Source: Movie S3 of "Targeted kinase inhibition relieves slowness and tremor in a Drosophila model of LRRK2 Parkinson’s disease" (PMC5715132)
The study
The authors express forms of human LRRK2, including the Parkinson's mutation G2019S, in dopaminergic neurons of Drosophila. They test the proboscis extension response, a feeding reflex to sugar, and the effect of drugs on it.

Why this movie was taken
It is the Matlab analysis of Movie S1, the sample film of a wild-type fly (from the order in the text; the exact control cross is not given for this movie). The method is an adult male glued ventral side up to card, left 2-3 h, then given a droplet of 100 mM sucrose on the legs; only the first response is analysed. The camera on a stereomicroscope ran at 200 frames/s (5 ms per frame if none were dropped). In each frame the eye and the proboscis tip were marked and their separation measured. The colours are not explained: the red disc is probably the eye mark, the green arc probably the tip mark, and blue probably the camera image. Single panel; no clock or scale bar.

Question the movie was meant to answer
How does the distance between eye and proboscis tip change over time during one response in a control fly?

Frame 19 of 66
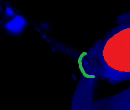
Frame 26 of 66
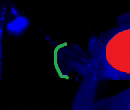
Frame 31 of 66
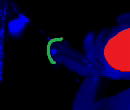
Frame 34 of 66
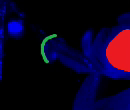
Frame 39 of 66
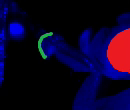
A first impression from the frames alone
Reach slows mid-extension and resumes as the labellar glint, tarsus and bright spot change together. Frames show: reach slows at about frames 27-29 while the labellar end lines up with the shaft beside the tibia. A strong glint grows on the labellar front by frames 30-31. At frame 32 the glint is gone, the bright spot has lost its lobe along the tarsus and the beaded tarsus is dimmer and broader, while reach picks up again. Knowledge: separate motor neurons drive the rostrum, haustellum and labellum. Inference: the lull could be a joint hand-over, or the labellum could be caught on the leg or on fluid bound to it, with a capillary link breaking at frame 32. If so, part of the apparent motor timing would be mechanical and would affect any genotype comparison made with this assay.

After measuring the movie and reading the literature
Fly's mouthpart may snag on its leg
In one filmed response of one control fly, the tip of the mouthpart almost stalled for about 20 ms beside a bright point on the fly's own foreleg and then moved on just as the leg shifted, which may mean that it was briefly caught or stuck there, although another fly stalled in a similar way with no leg nearby.

A sugar droplet on a fly's forelegs makes it unfold its proboscis: rostrum, then haustellum, then the soft labellum at the tip. The paper times this by the eye-to-tip distance. In its sample control fly the first reader saw the reach slow, then resume as a glint, the foreleg and a bright spot changed together.

The sequence is there, once, in one fly. Movie S1 is the unpainted recording of the same response. The labellar front, advancing 4-5 px per frame at frames 25-26, slows to about 1 px per frame at frames 27-30, about 20 ms, and makes one 3.4 px step at frame 32. The hand marks agree, and flicker alternates unbroken, against lost frames.

The stall is local. The rostrum advances steadily and the lower labellum continues. Only the front, beside a small projection on the foreleg, holds. The glint begins on that projection, visible from frame 13, before the labellum arrives. It brightens during the stall, slides forward at frames 30-31 and goes at frame 32. In that frame the bright spot loses its lobe and the upper leg, otherwise still, shifts about 0.6 px toward the head.

I infer that the labellum was briefly held by the leg, about 50%, and by sugar solution specifically about 30%. Contact in depth, fluid and force are untested and cannot be tested in these films. No meniscus is resolved, and a similar glint returns when the labellum is past the spur.

Several results weigh against it. Leg steps as large as that at frame 32 are common later in the movie: it ranks 10th-11th of 57, being notable only for its timing and quiet neighbours. The only other fly, expressing G2019S, stalls for about 30 ms at a similar eye-tip distance with no leg or droplet near, so a lull needs no obstruction. When leg and labellum later meet or overlap in that fly, I see no such glint or snap. It is a weak control, with a different pose and genotype.

The main rival is therefore an ordinary joint hand-over, about 35%. Serial, overlapping steps are established (PMC5315463), and the stalled front moves at rostrum speed. It does not by itself explain the coincidence at the leg.

The source passages and figures I examined do not report contact; Figure 4 plots whole traces, some with plateaus. One event in one control fly says nothing about bias between genotypes. What remains is a modest caution: note leg and droplet contact when scoring this reflex, and repeat with light-activated sugar neurons and no droplet.

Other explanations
1. Ordinary hand-over from rostrum to haustellum/labellum, with the leg overlapping only in projection (about 35%). For: PER is serial and partly overlapping (PMC5315463); S2 stalls at a similar eye-tip distance with nothing near; the stalled front moves at rostrum speed. Against: does not predict a stall at a leg landmark or a same-frame change of glint, leg and bright spot. S2 is a weak control: other genotype, pose, and a dim tip.
2. Leg or tarsus moved first and incidentally freed the labellum, or the leg step is a spontaneous movement (about 20%, overlaps the main reading). For: largest changes at frame 32 are at tarsus and bright spot; similar leg steps occur elsewhere. Against: the front had begun to speed up and the glint to slide at frames 30-31.
3. Labellar unfolding or spreading alters outline and reflection (about 20%, may co-occur). For: abrupt shape change at frame 26, later glints at the front. Against: does not explain the leg step.
4. Marking error, lost or spliced frame, camera shift (under 5%): raw front stalls too, flicker parity unbroken, head still.

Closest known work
Nearest: PMC5315463 (opened, word-matched passages): five consecutive, partly overlapping PER movements; timing changes when motor neurons are silenced, possibly from anatomical constraint or sensory feedback. Same: serial steps, mechanics may affect timing. Differs: 25 or 50 frames/s, no leg or fluid snagging in the passages read. What is left as new is only the possible catch on the fly's own leg, seen once.
PMC7316511 (opened, word-matched passages): reaching to a sucrose droplet on the legs, with joints glued. Same: same reflex, movement deliberately constrained. Differs: no labellum-leg catching found.
PMC9882754 (opened, word-matched passages): labellar mechanosensory neurons connect to motor neurons, so contact could also change drive. Differs: food contact, not own leg.
PMC5792911 and PMC4221773 (not opened, search openings only; the first also): butterfly proboscis wetting, a physical analogy only.

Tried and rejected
Marking jitter: rejected, the raw edge stalls. Lost or spliced frame: made unlikely by flicker parity and palp step. Camera or head shift: rejected. Droplet advance as cause of the leg step: edge about steady in frames 29-33, although leg drift in frames 20-27 accompanies its approach.
Tests that went against me: the leg step at frame 32 ranks only 10th-11th of 57 by size, so I no longer treat it as strong evidence; no snag seen in S2 at leg-labellum overlap; S2 lull without obstruction. Uninformative: tarsus cross-section profile; palp tracking in S2 locked on a static feature. Eight searches (20-22, 26-28, 32, 33) found no report of labellum-leg sticking; the search matches only titles and abstracts.

